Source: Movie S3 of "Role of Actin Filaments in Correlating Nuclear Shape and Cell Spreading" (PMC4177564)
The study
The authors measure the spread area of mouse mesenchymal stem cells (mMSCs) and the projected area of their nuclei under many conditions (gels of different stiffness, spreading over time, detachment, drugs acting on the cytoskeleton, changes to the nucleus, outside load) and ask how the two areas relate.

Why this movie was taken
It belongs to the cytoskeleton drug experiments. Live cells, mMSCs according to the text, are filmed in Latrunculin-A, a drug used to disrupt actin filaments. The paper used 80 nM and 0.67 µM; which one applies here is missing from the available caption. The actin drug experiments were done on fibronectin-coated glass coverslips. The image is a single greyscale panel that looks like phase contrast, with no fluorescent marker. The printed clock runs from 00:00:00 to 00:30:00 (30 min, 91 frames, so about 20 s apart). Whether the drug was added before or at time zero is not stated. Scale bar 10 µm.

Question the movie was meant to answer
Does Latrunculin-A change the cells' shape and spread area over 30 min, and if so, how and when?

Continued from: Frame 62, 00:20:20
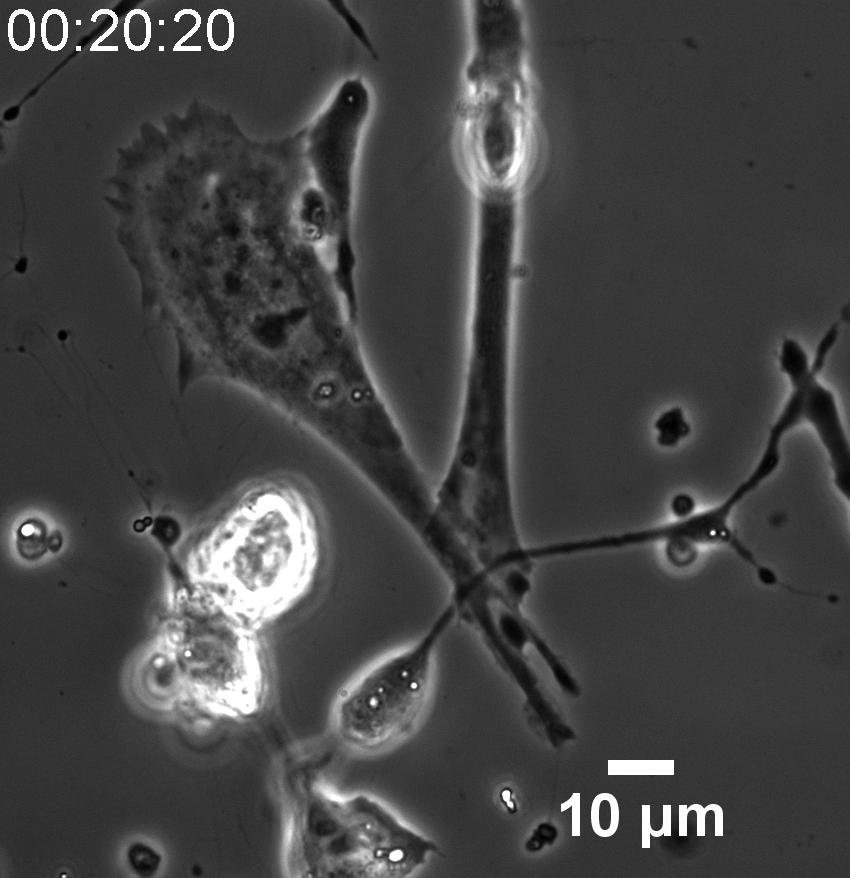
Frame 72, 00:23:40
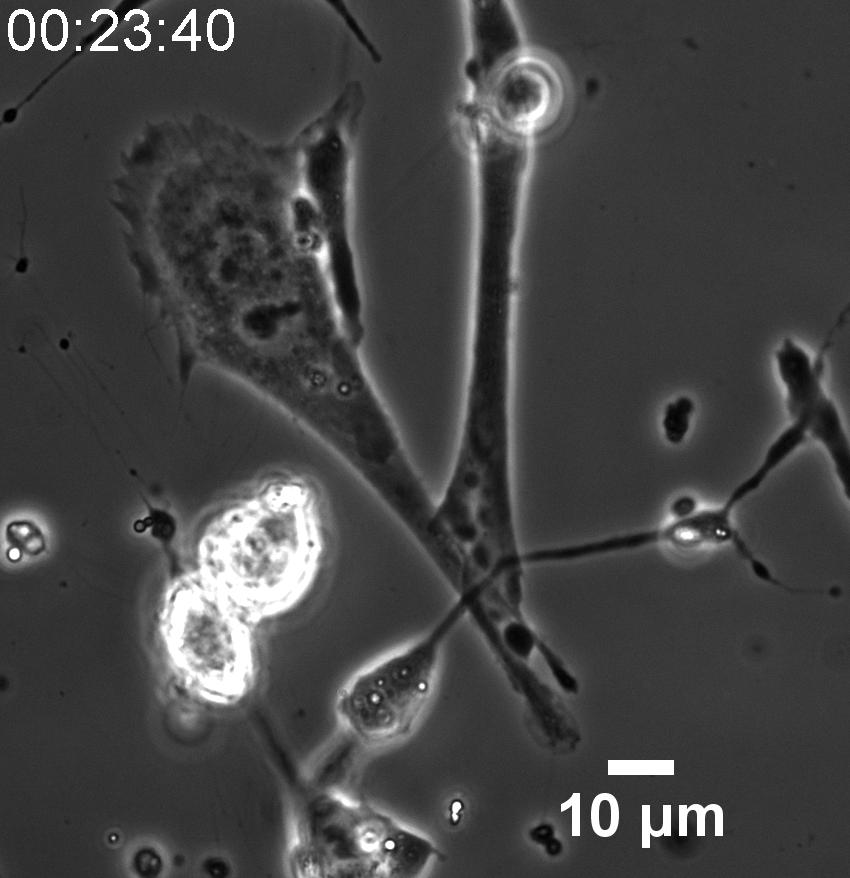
Contraction and cortical recovery alternate in the cell beneath the rounded one, so both herniation and compaction are recurring phases. Its outer-flank dome persists to about 22:00, is drawn in by 22:40, and the cell then tightens into a smooth, refractile oval. Enough cortex apparently re-forms to reclaim the bulge. The rounded cell only carries a small apical bleb.

The tall neighbour's swelling also reverses direction, shifting some 6 µm up the shaft and bulging sideways as a smooth dome by 22:40. The dome keeps a dark, dense core, so it carries cell contents, possibly the nucleus, rather than clear fluid alone; they probably escape there through a new weak patch. The bead between the tail prongs enlarges while the one in the tall neighbour's base evens out. The slender neighbour drains its end-knob to a thin tip as its lower part thickens, and the short spindle refills its foot toward the bottom cell. The far thin cell's body rounds up and turns refractile around 23:00.

The large cell's front recedes about 2 µm further between spikes and its granules creep frontward, but it remains spread, without clear nuclear shrinkage.

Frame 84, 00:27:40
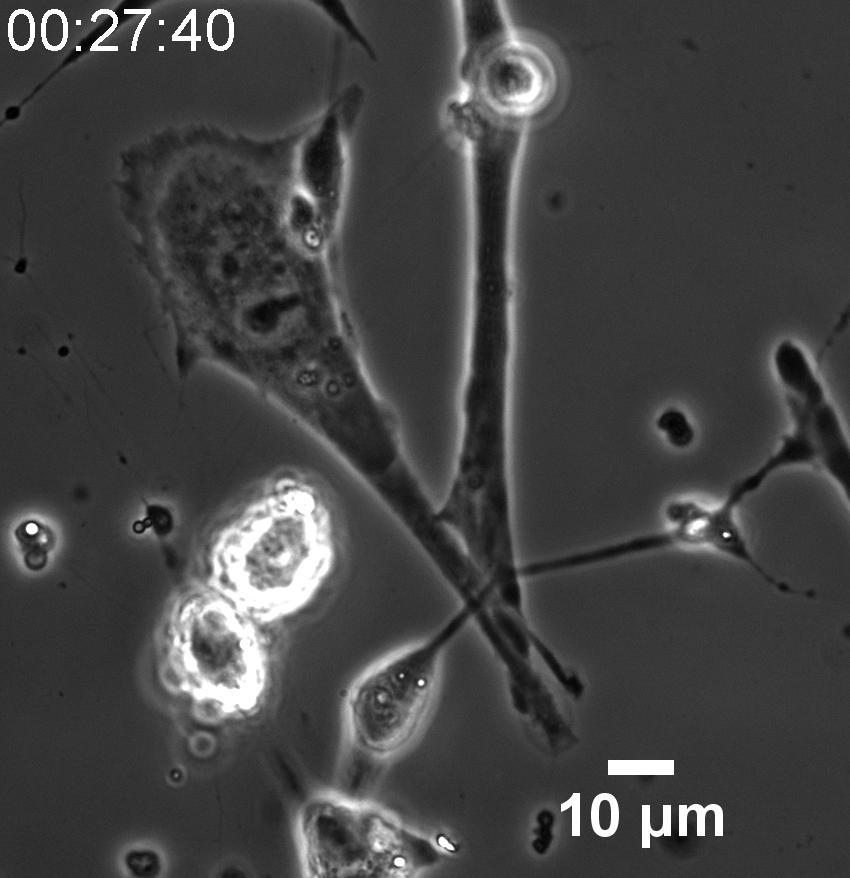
The rounding cells keep cycling between contraction and blebbing while their links to neighbours fail. The cell beneath the rounded one stays compact until about 25:40, apart from small blebs. It then pushes a clear dome from its lower outer flank by 27:00 and draws most of it back within 40 s. Residual actomyosin probably drives the cytoplasm out, and re-formed cortex recovers it. The process between it and the bottom cell thins to a faint stub on the bottom cell's side, and its link to the anchored knob thins, as the cell shifts about 2 µm away from the knob.

The slender neighbour empties its lower half, mostly after 25:40, and gathers into a short spindle at its upper end. The short spindle's foot drains again. The tall neighbour's dome persists, but the large bead between the tail prongs below it flattens, so that pearl too is reversible.

The large cell's front spikes now shorten as the edge recedes, so some outermost anchors are probably yielding. Its nucleus almost stops, moving less than 1 µm in four minutes, and shows no clear shrinkage. The cell remains spread.

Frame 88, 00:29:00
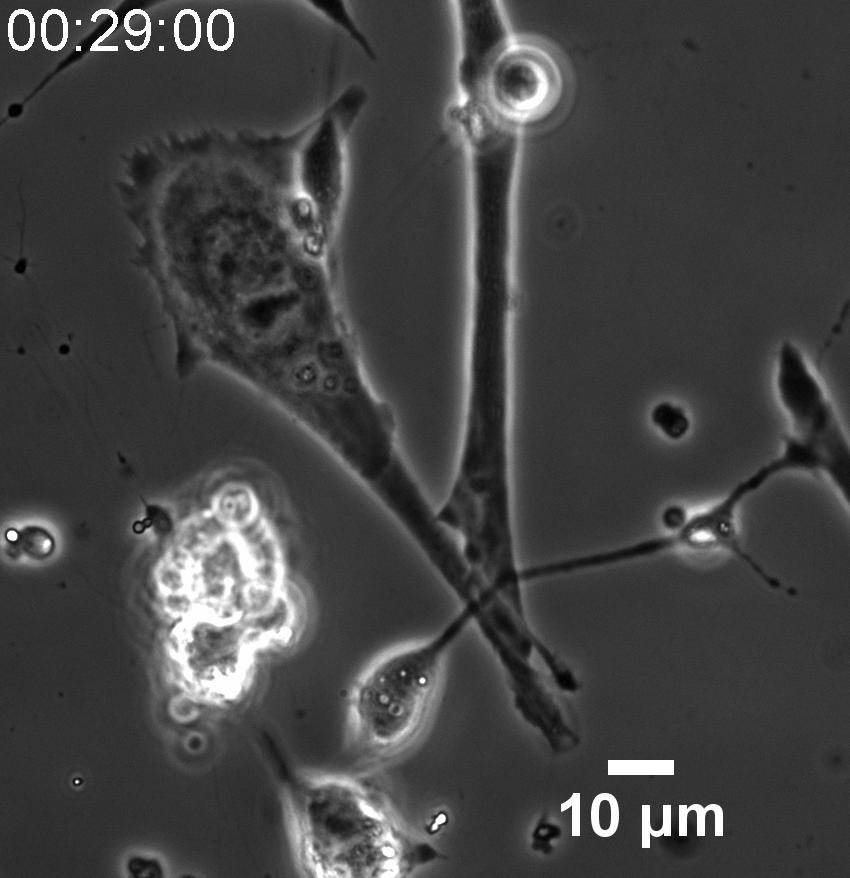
The rounded cell now joins the violent blebbing seen in its neighbour. Until about 28:00 it is a fairly smooth refractile oval, but by 28:40 it carries an apical dome, and by 29:00 blebs cover much of its surface and its body has shifted about 7 µm toward the anchored knob. Contraction probably bursts through several weak patches of cortex at once while poor anchorage lets the whole cell roll; apoptotic blebbing could look similar. The cell beneath stays comparatively compact, but a refractile bulge grows where the two press together, on the side facing the short spindle.

The bottom cell contracts suddenly in the last 20 s. Its flat upper edge swells into a thick, refractile dome and its pointed corner shrinks to a dark lobe, while the short spindle's foot fades away. The stub toward the cell above darkens in continuity with the bottom cell, which supports assigning it there.

The slender neighbour refills its end-knob. The large cell's front spikes stand out again as the edge between them recedes, so most outer anchors still hold, with no clear nuclear shrinkage.

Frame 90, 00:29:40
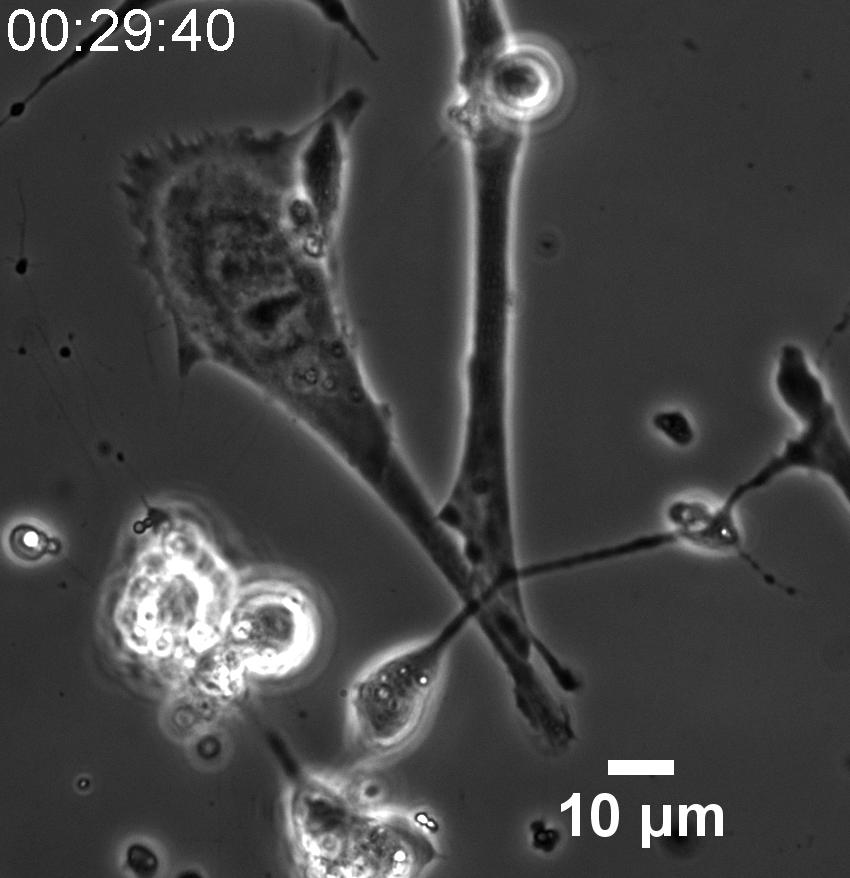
The cell beneath the rounded one herniates again, and this time its granular contents follow almost at once. By 29:20 a smooth, refractile dome has erupted from the flank facing the short spindle, the side opposite its earlier domes, and by 29:40 this is a sphere about 13 µm across with dark, granular contents, while the original lower body shrinks to a clump. Contraction probably drove cytoplasm through one weak patch of cortex, as around 14:00, so this may again be reversible; the change of side suggests that the weakest patch moves. The rounded cell is pressed against the same flank, so I assign the dome by the matching loss of lower body.

The rounded cell shifts about another 7 µm, now abutting the anchored knob, with many small blebs, which fits weak anchorage.

The bottom cell's sudden contraction largely reverses: its dome flattens, its pointed corner refills, and a small bleb appears on its upper edge. The far thin cell's body loses its bright refractility and becomes two-lobed, while its branched neighbour's pointed tip rounds above a new neck, probably from similar cortical weakening.

The large cell stays spread, its spikes and nucleus essentially unchanged.

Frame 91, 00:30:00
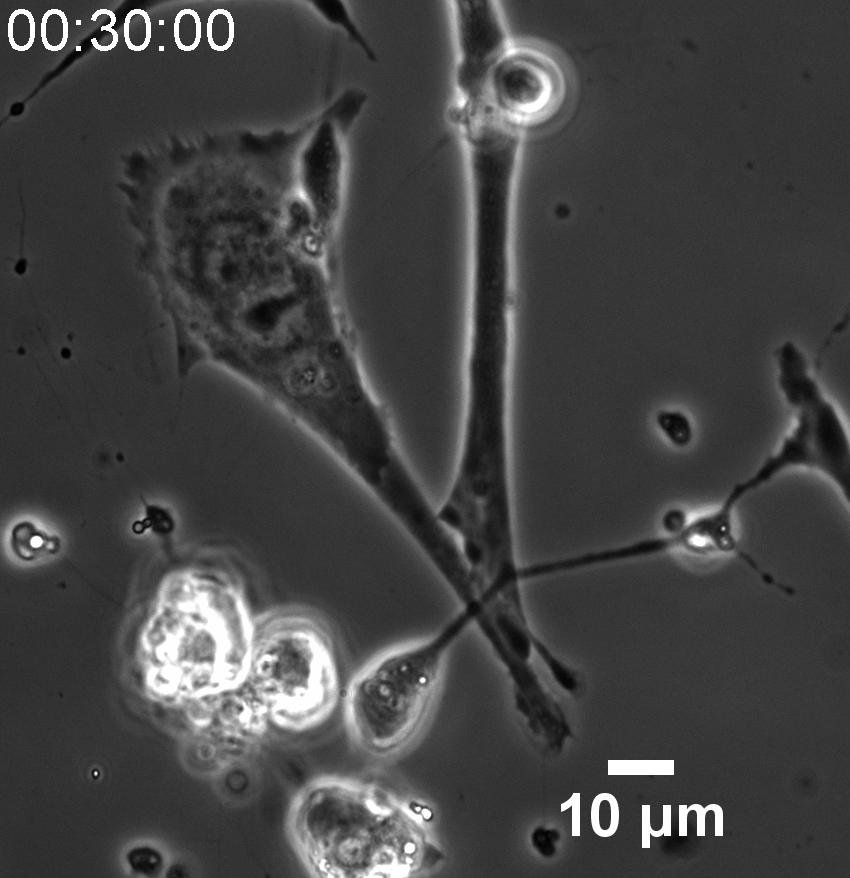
The poorly anchored cells finish the movie still contracting, and two of them now move as one unit. The rounded cell, the cell beneath it with its dome, and the small blebs below all shift about 7 µm away from the anchored knob toward the bottom cell, so they are probably stuck together and barely held by the substrate. The knob stays put with a short neck pointing toward them. The bottom cell contracts into a refractile dome again as its pointed corner and stub shrink; it may have tugged the pair, though elastic recoil or fluid drift could also move them.

The granular herniation persists. The rounded cell's many small blebs merge into broader bulges. The far thin cell re-rounds with one dark bleb, and its branched neighbour's swollen tip empties again.

The large cell stays spread with no clear nuclear change. Over 30 min, then, response follows anchorage: early tail retraction and slow edge loss in this cell, reversible blebbing in weakly attached ones. Without a pre-drug record, not all of this can be attributed to Latrunculin-A.

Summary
These mesenchymal stem cells stay flat when actin assembly and adhesion to the substrate balance actomyosin tension. Latrunculin-A removes monomers from assembly, so tension probably wins wherever cortex or anchorage is weakest.

The largest cell withdraws its tail by 02:20, leaving retraction fibres, then loses area along its near flank until about 08:20. Its front afterwards recedes slowly between persistent spikes, while the tail's prongs refill and advance a few micrometres between about 10:20 and 14:40. It ends smaller but still spread.

Weakly attached cells behave differently. Small blebs are present from the start. From about 09:00, the cell beneath the rounded one herniates, refills and compacts repeatedly: granules fill its outer bulge at 14:40 and it has emptied by 15:20, it is compact at 17:20, and it herniates again, on the opposite flank, by 29:40. Slender neighbours shuttle cytoplasm between ends, and thin processes bead and even out. Such reversibility suggests that contraction persists and some cortex re-forms, as known for bleb retraction in other cells [PMC4632591]. The initially rounded cell never respreads; it blebs heavily from 28:40, and by 30:00 shifts together with its neighbour.

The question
Partly. Shape clearly changes during exposure, but without a pre-drug record or vehicle control the movie cannot assign every change to Latrunculin-A, and the dose is unknown. Blebbing alone is not specific: cells in the same study's compression movie S5, whose caption mentions no drug, also bleb.

Comparing 00:00, 09:40, 20:20 and 30:00, hand outlines of the largest cell give an area loss of about a fifth by 09:40, little more by 20:20, and about a third by the end, with errors of several percent. "Pinned" in my notes therefore understated its gradual loss. The route is early tail retraction, then edge withdrawal between adhesions, without collapse. Poorly spread cells bleb and round reversibly (14:40, 15:20, 27:40, 30:00). While its nucleus is legible, the large cell's nuclear area stays near 200 µm² (00:00 and 14:40), so spread area falls without a matching nuclear loss; later its outline is too indistinct to measure.

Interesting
First, the large cell's nucleus travels about 14 µm toward the front, while the front itself recedes. The movement builds up after the tail has already gone, runs at roughly 0.4–0.8 µm per minute from about 05:20 to 20:20, and nearly stops after 24 min. Attached landmarks shift only about 1–2 µm, so I am confident of it. Lost rear or flank anchorage may unbalance forces on the nucleus. Alternatively, fibroblasts use actin flowing back from the leading edge to hold the nucleus rearward [PMC8043254], and the drug may release that hold. Tracking a nuclear label with blebbistatin, nocodazole or disrupted LINC complexes would test this, alongside vehicle controls.

Second, cytoplasm repeatedly herniates and returns (14:40 to 15:20). Partial actin loss may leave an unstable but contractile cortex. I am confident of the reversals, less so of the mechanism, and dying cells can bleb. Imaging actin and myosin across doses, with blebbistatin, washout and a death marker, would separate these.

Third, beads form, merge and flatten along thin processes (14:40, 20:20, 27:40). Membrane tension overcoming a weakened cortex is plausible, with moderate confidence; moving organelles or passing cytoplasm could contribute, and where cells overlap a bead's owner is uncertain. Changing osmolarity or membrane tension while imaging membrane, microtubules and organelles would help.

